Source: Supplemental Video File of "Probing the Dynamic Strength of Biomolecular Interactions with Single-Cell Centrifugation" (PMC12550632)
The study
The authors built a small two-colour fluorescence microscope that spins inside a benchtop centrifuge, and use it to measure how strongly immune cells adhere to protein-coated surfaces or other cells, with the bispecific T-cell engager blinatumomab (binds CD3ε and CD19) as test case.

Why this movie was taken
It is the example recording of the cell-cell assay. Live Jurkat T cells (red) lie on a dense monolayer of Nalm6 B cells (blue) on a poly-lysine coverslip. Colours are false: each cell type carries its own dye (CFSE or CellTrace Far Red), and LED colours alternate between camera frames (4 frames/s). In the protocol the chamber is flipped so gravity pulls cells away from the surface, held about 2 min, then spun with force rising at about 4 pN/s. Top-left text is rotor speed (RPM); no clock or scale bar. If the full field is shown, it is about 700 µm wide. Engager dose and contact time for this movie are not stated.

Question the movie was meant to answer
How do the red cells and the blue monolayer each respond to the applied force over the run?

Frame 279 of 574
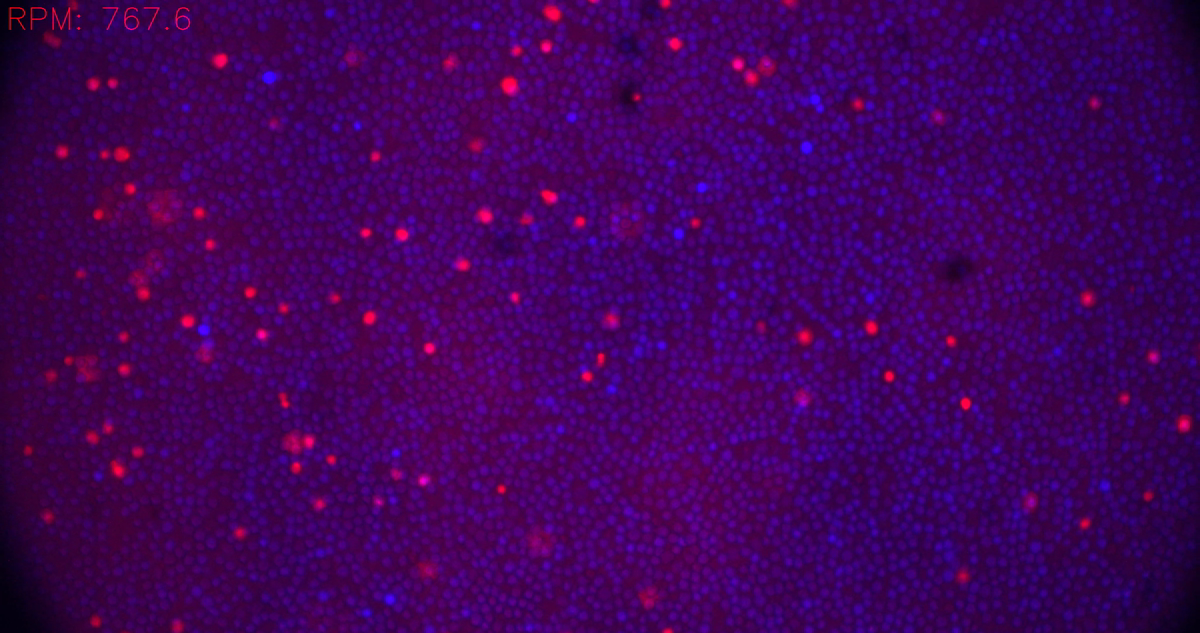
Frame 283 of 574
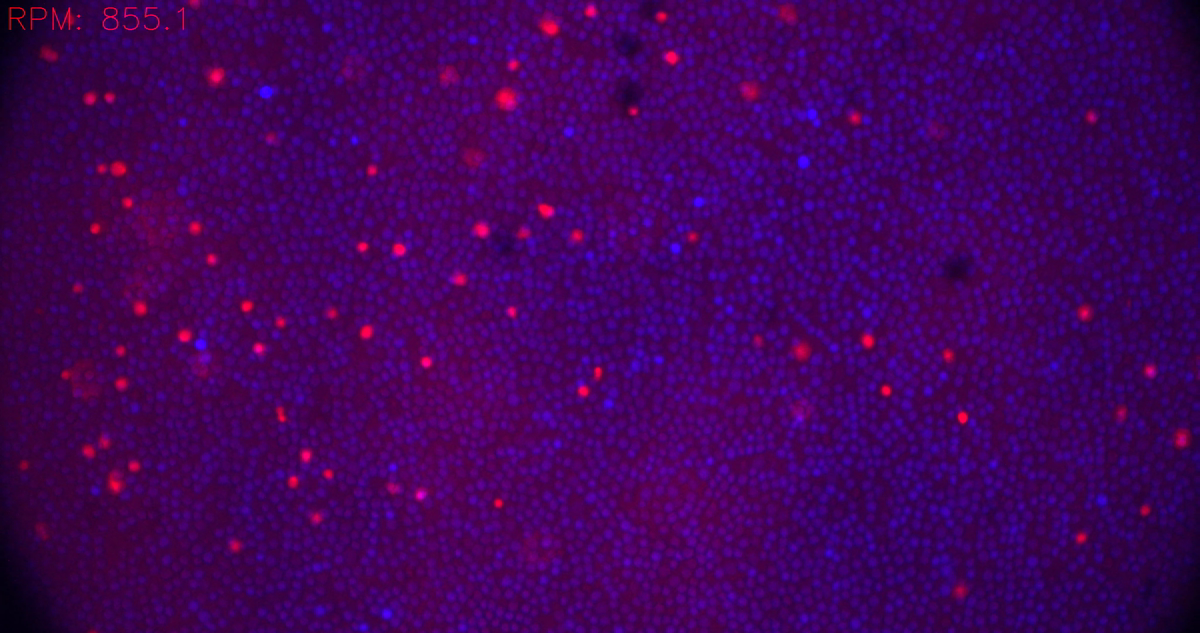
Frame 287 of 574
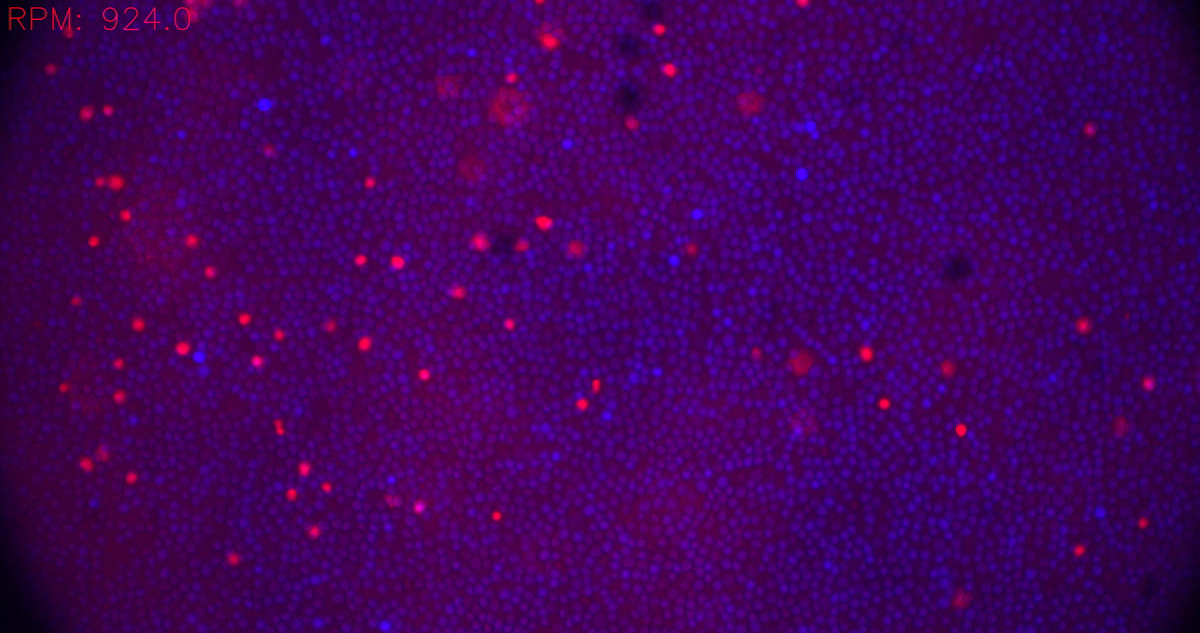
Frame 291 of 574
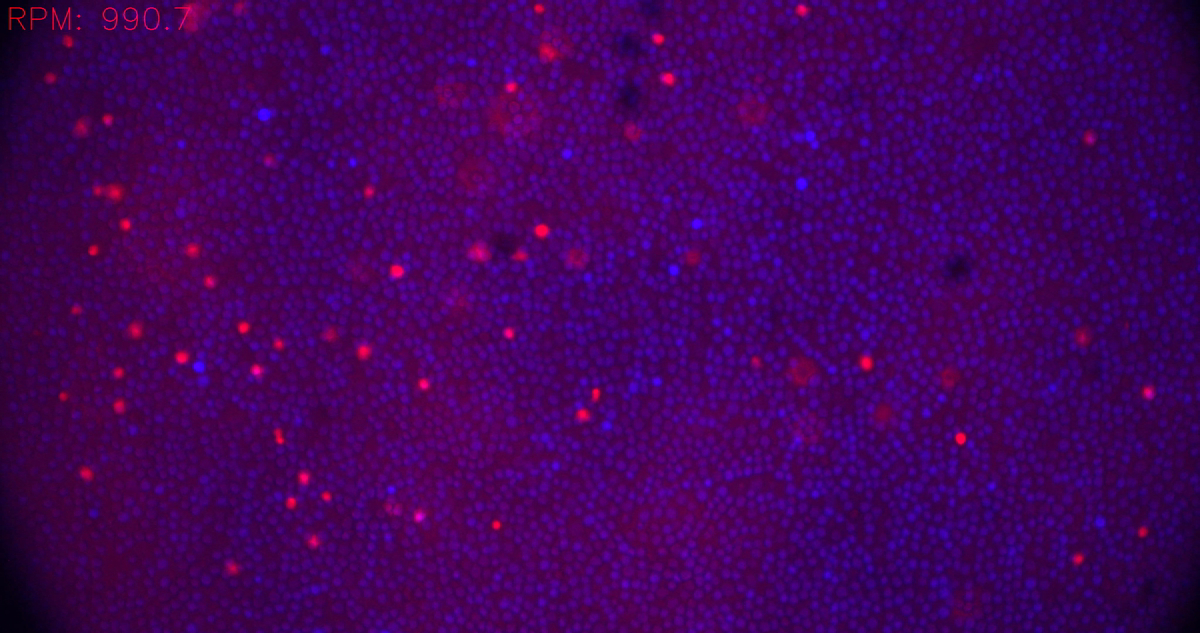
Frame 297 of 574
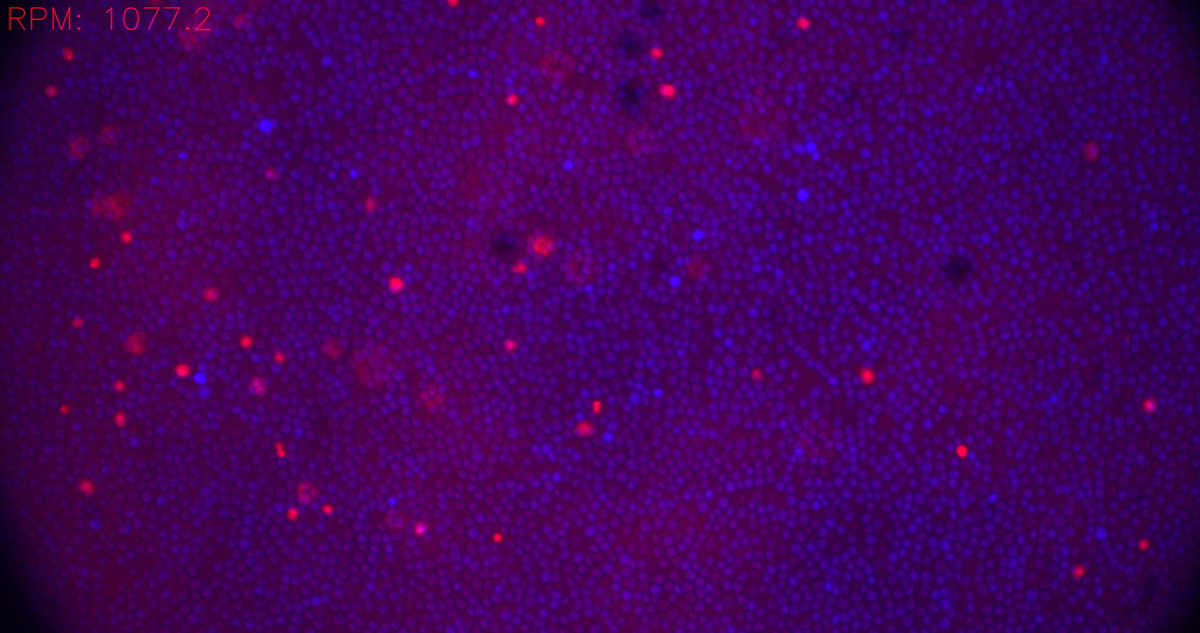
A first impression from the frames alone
Neighbouring T cells lift together and descend at a similar slow rate, like creep under a force ramp. Seen: four T cells within roughly 100 µm become halos over the same few frames, and their halos widen gradually, frame by frame, while load rises. Established: freed cells at this speed should leave focus in well under a second. Inference: the descent is limited by something dissipative, most simply membrane flow into tethers. If so, each halo is a creep measurement on a living cell, and loss of sharpness precedes molecular rupture. Similar rates in several cells would suggest a shared membrane property rather than individual bond number. The close timing could reflect local adhesion or chance.

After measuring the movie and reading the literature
Pulled T cells sink slowly before coming free
In one recording of a centrifuge pulling T cells off a layer of B cells, 37 of 62 tracked cells that left late sank slowly over two seconds or more, as if still hanging on something that stretches.

What is untested comes first: no strand is visible, and the movie has no bead, drug or no-engager control. The cause of the slow descent is inferred.

What is seen is firm. Between frames 283 and 297, as the rotor climbs from 855 to 1077 rpm, seven T cells in the upper middle spread into wider, fainter discs over several seconds. In six of seven the total red light is kept, as expected of one cell leaving focus. Eighteen neighbours and the blue layer stay sharp, so the cells move, not the focus. Across the field, 37 of 62 tracked cells that lift at or after frame 276 do this for about 2 s or more; 21 vanish within two frames. Over the whole ramp it is 51 of 153, so this is a habit of late leavers.

The movie holds its own yardstick. At 1 g, 99 loose cells widen at a median 0.28 px per frame. Scaled by rotor speed, free cells late in the ramp should vanish within a frame. All 36 late cells with a usable rate are at least 8.8 times slower, 34 of them over 10 times. Cells leaving at the start of the spin are close to free fall, with a median factor of 2.3. The late cells are therefore still held.

Membrane tethers are the simplest holder. The inferred drop is tens of micrometres, and the inferred speed and load are near those of a monocyte tether, about 40 pN at 3 um/s. Twelve of 37 slow cells step in a single frame, 11 confirmed by brightness alone, much as neutrophils jump when a tether breaks. Against this, 25 of 37 show no step, the steps are smaller than free fall predicts, two of the seven cells slow as load rises, and the neutrophil law asks for more force than the nominal load. Body stretch or other strands remain possible.

Two parts of the first reading fail. Lift-off is no more clustered than chance (p 0.40-0.94), and rates are not shared: they differ four-fold among the seven and rise with cell size.

The paper does not report this. Its text counts cells as bound or gone, and Figs 1, 2, 5, S6, S15 and S17 show stills or count curves. A reviewer raised soft cells peeling; the authors deferred it. Leukocyte tethers are long known; the new part is the setting and the count. The practical point is that late detachment times may mix membrane flow with bond rupture. Matched rigid beads, no-engager runs and a labelled membrane seen from the side would decide.

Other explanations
1. Free cells slowed by fluid drag or near-wall lubrication: about 3%. Against: 36 of 36 at least 8.8 times too slow; lubrication delays release by well under a second (inference). Not excluded for the early cells, which are near free fall. 2. Focus drift or chamber flexing: under 2%; 18 sharp neighbours and blue layer unchanged. 3. Frame blending: under 2%; both colours change every frame and 21 of 62 late cells vanish within 2 frames. 4. Stretch or peeling of the cell body without tethers: about 10%; could explain the first few pixels, and the short 4-5 frame events, but not an inferred drop over two cell diameters. 5. Other strands (DNA, debris, cell coat, clumps hanging from a neighbour): about 10%; not excludable optically. 6. B cell pulled off with the T cell: under 5%; blue signal under 8 of 8 checked sites changed by at most 0.06. 7. Locally shared lift-off: not supported (p 0.40-0.94).

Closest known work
Nearest: PMC4928115 (opened): rolling neutrophils on tethers 1-30 um long jump when one breaks. Same slow-then-jump sign; differs in flow, cell, and tethers seen directly. PMC3656870 (opened): THP-1 detached by AFM through several viscous tethers, about 40 pN each at 3 um/s. Same dissipative detachment; differs in imposed speed and integrin bond. PMC8230032 (opened): neutrophil tether review, force-speed law, about 20 um lengths. PMC3091878 (opened): T cell force probe, no tether pulling in the passages found. PMC9855465 (acoustic avidity): search hit, not opened. Left as new: slow descent of T cells from a B cell layer under centrifugal load, counted in many cells at once. Searches found no such report; one last search was refused, and only open papers by title and abstract were searchable.

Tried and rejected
Dropped: local synchrony; a common creep rate (four-fold spread in seven cells); focus drift; loss of the B cell. Rate versus lift-off time: rho -0.30, p=0.077, not significant. Narrowed: 'most cells' holds only for late lift-offs (51 of 153 overall). One of 12 jumps, at (124,133), failed the fit-free brightness check, leaving 11. Limits: the first tracker fails above about 28 px radius; cells near a neighbour or the edge were excluded, so counts are a subset; rates exist for 36 late cells only; among early cells, one fitted rate was negative (noise). NA is not given, and the S6 scale bar implies a smaller field than 700 um.

